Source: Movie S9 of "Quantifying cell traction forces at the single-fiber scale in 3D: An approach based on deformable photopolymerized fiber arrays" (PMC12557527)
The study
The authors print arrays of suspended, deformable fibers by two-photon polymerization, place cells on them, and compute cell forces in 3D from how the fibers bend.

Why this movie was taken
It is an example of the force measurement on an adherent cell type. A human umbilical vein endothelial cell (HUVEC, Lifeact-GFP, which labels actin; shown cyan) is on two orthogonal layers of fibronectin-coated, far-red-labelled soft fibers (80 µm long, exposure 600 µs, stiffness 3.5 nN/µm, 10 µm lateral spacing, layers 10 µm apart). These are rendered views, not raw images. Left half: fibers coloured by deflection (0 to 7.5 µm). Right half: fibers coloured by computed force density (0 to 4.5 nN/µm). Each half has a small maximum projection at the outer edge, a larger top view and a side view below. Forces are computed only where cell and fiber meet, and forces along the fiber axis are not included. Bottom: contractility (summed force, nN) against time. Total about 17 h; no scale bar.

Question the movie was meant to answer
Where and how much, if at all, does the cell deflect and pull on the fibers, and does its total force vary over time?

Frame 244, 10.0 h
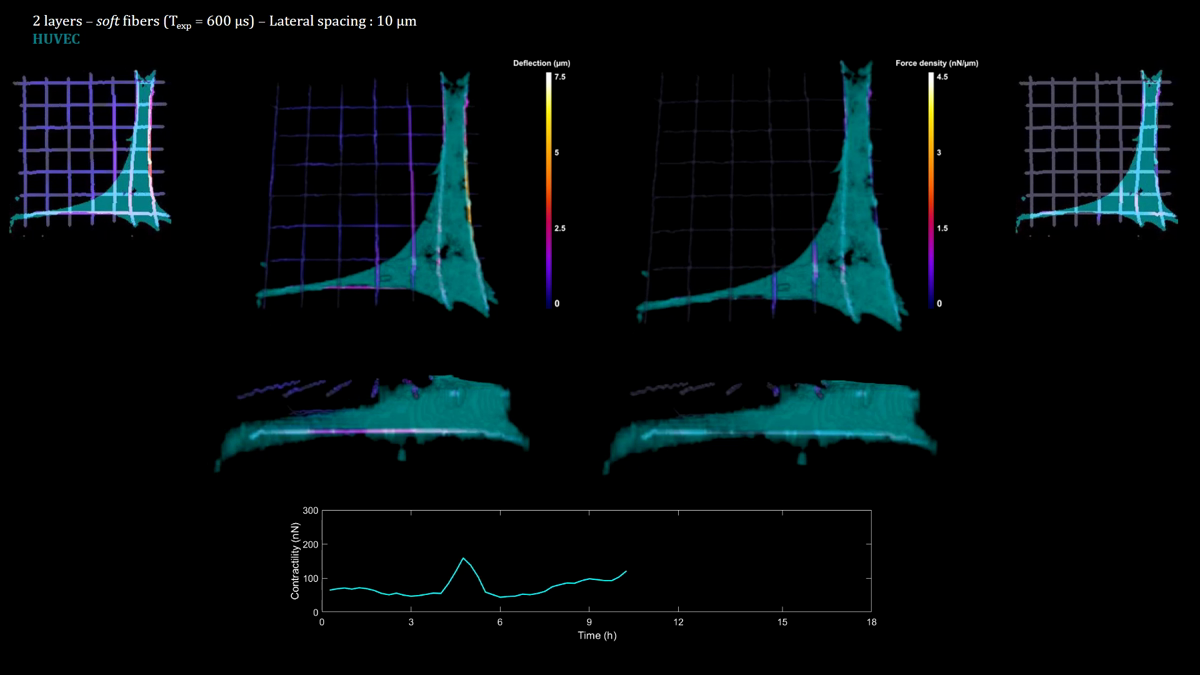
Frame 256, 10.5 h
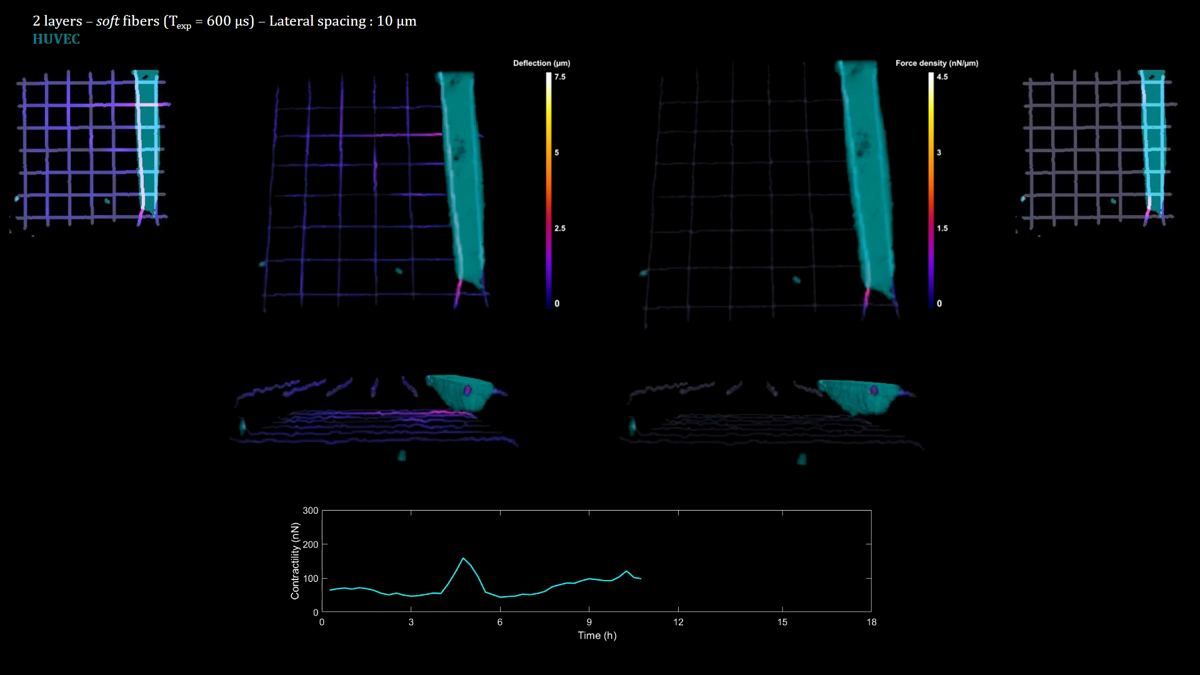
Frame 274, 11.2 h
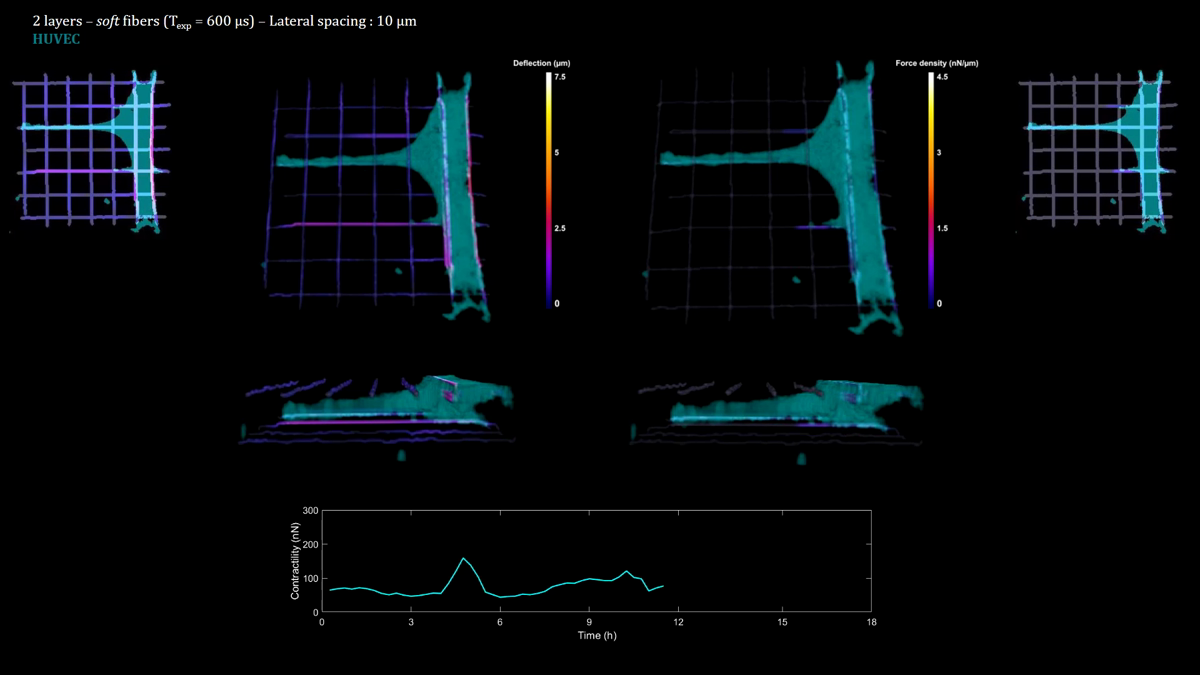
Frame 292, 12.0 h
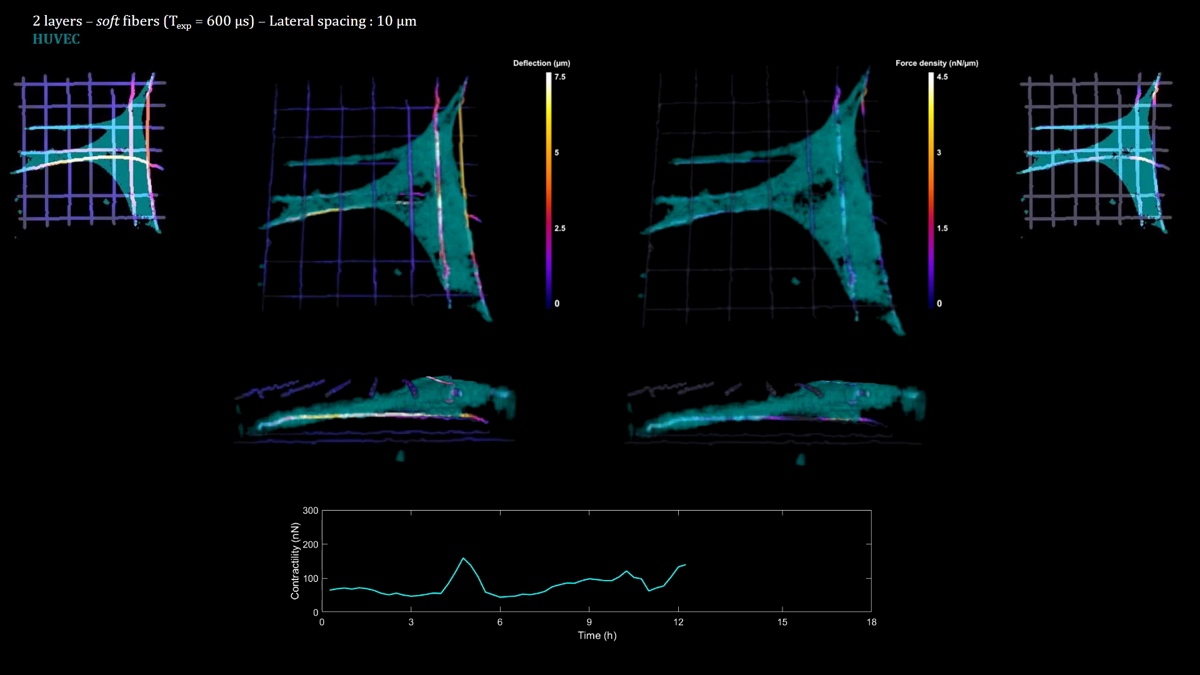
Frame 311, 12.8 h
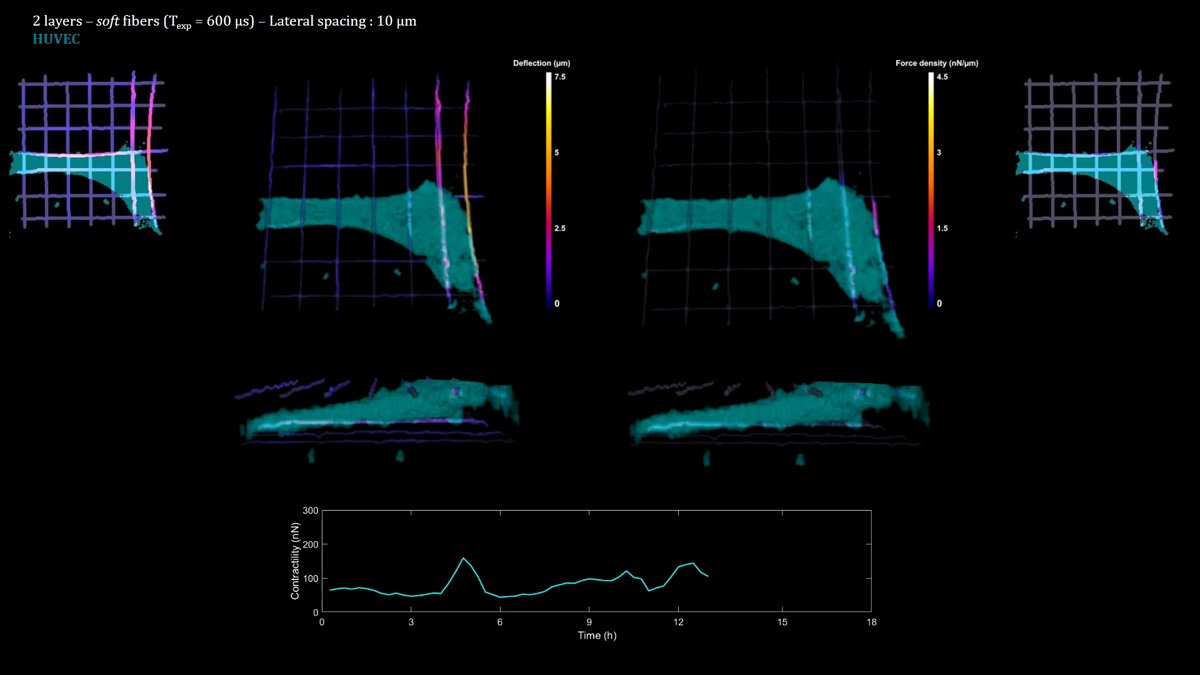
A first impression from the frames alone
Late force bursts recur about every two hours, unlike the isolated early burst. Seen: the completed trace has peaks near 10, 12.2, 13.8 and 15.9 h (about 120, 145, 160 and 110 nN), separated by roughly 1.6-2.2 h, while the first half has a single burst near 4.5 h. Each late peak comes while a lower-layer arm and an upper bridge are held together. Each fall is accompanied or followed by loss or remodelling of a contact. Inference: the cell may have entered a load-and-fail cycle, in which gripping across layers builds tension, adhesions slip and the cell re-spreads, or it may follow a slow myosin/Rho rhythm. The notes treat the bursts one by one, and four peaks are too few to prove periodicity.

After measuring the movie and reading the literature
Late force bursts: real, but not a rhythm
A single blood-vessel cell pulls hard in four late bursts while it bridges two layers of fibers, but the three intervals between bursts are no more regular than smoothed random fluctuation, and the paper already plots these bursts and links force peaks to gripping both layers.

The late bursts are there, but the rhythm test came out negative. In this one cell the trace peaks at 10.25, 12.5, 14.0 and 16.0 h (121, 146, 159 and 108 nN), after one early burst at 4.75 h (159 nN). The movie's axis is faulty after 12 h; Fig. 4C(i) agrees with my times.

The three late intervals are 2.25, 1.5 and 2.0 h. Smoothed or correlated noise is this regular in 13-47% of qualifying runs, gives as strong a spectral peak in 20-58%, and has a typical spacing already near 2 h. A steady two-hour recurrence appears in none of five other movies, although isolated intervals of 1.75-2 h occur in three. The trace seems smoothed. Off-cell tracking errors fall around the 14 h peak; removing an assumed contribution lowers it without abolishing it.

Contact with the second layer is the best available explanation, but a partial one. Three of five bursts follow a newly extended lower-layer arm; the 10.25 and 14.0 h bursts rise with the arm already out. Three of five falls come with loss of that arm; the falls after 12.5 and 16.0 h do not. Force also climbed from 44 to 86 nN between 6 and 8.5 h while the cell stayed narrow. Over the whole movie, arm length correlates with force half an hour later (rho 0.82; late half 0.56, P 0.04), and two-layer windows have higher force than one-layer windows (99 against 56 nN), but these are largely early-versus-late differences. In the late half, step changes of arm and force are not significantly linked. The depth-force link is moderate in three other HUVECs and absent in two fibroblasts.

Seen: bursts, arm growth and loss, and periods on one or two layers. Untested: what causes each burst. Adhesion slip, myosin and Rho were not imaged, and forces along the fibers are omitted, which the authors estimate at up to 65% of measured contractility during bursts.

The paper plots all five peaks in Fig. 4C(i) and Sup. Fig. N3.1, and its Supplementary Note 3 speaks of contractile bursts and links residual-force peaks to holding both layers. It does not discuss the late spacing. Fiber stretch followed by adhesion failure is known in other cells (PMC6414652). What is left as new, a two-hour period, rests on three intervals in one cell and is not supported.

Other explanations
1. Repeated load-and-fail cycle with a characteristic period (about 10%). For: 3 of 5 bursts end with arm loss. Against: 2 of 5 do not; three intervals are indistinguishable from noise; 0 of 5 other movies repeat it. Adhesion slip not imaged.
2. Slow myosin/Rho rhythm (about 5%). No reporter, no significant period. The two bursts that rise with the arm already out (10.25, 14.0 h) leave room for a contractility change that is not contact-driven, but not for a shown rhythm.
3. Contractility changing independently of contact and irregularly (about 15%). For: the same two bursts, the one-layer rise at 6-8.5 h, and the weak late step-change test. Against: whole-movie and early-half link of arm to force.
4. Tracking artefact alone (about 5%). Off-cell hot ends are real errors, but peaks survive assumed subtraction and on-cell coloured force peaks at 14.0 and 16.0 h. The 16 h burst is least secure.
Modifier, not a separate cause: axial forces are omitted, so shifting load between bending and axial pull changes apparent contractility; the SI estimates up to 65% of measured contractility during bursts.

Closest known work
PMC12557527 (source, opened): the same trace and bursts, two-layer contact linked to residual-force peaks. Left as new: only the late spacing of about 2 h, which does not pass testing.
PMC6414652 (opened): nearest outside paper. Cells in deformable fiber matrices stretch fibers, then adhesion failure gives sudden recoil and translocation. Same load-then-fail idea; differs in aligned synthetic matrices and no per-fiber force trace with a period in the passages read.
PMC2764386 (opened): fibroblasts in collagen pull matrix through continuing extension and retraction of protrusions; differs in cell type and matrix.
Not opened, abstract only: PMC8942371 (Rac1/RhoA and traction in protrusion-retraction cycles); PMC7710677 (Rho contraction pulses); PMC5458120 (motor-clutch traction); PMC4275901 (force fluctuations in suspended fibroblasts).

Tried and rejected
Tests that came out against a claim: periodicity (CV, spectrum, ACF); repeat in other movies, 0 of 5; late step changes of arm versus force, not significant; depth-force link in NIH/3T3, absent.
Tests that cannot be run: long records from many cells; adhesion, myosin or Rho reporters; removal of tracking errors from the raw force series (only an assumed size could be subtracted); one- versus two-layer comparison within the late half (no late window is fully one-layer).
Tracking errors as the whole cause: rejected under assumed subtraction. Coloured-pixel proxy for force: r 0.62 raw, 0.74 with a 3-point mean and one-step delay; late-half rank correlation with the trace at most 0.42, so support only. First arm measure from the top view broke when fibers split the cell mask (77 px at block 49) and was replaced by the maximum projection. My earlier ~80% for contact-driven bursts was lowered after the burst-by-burst count.

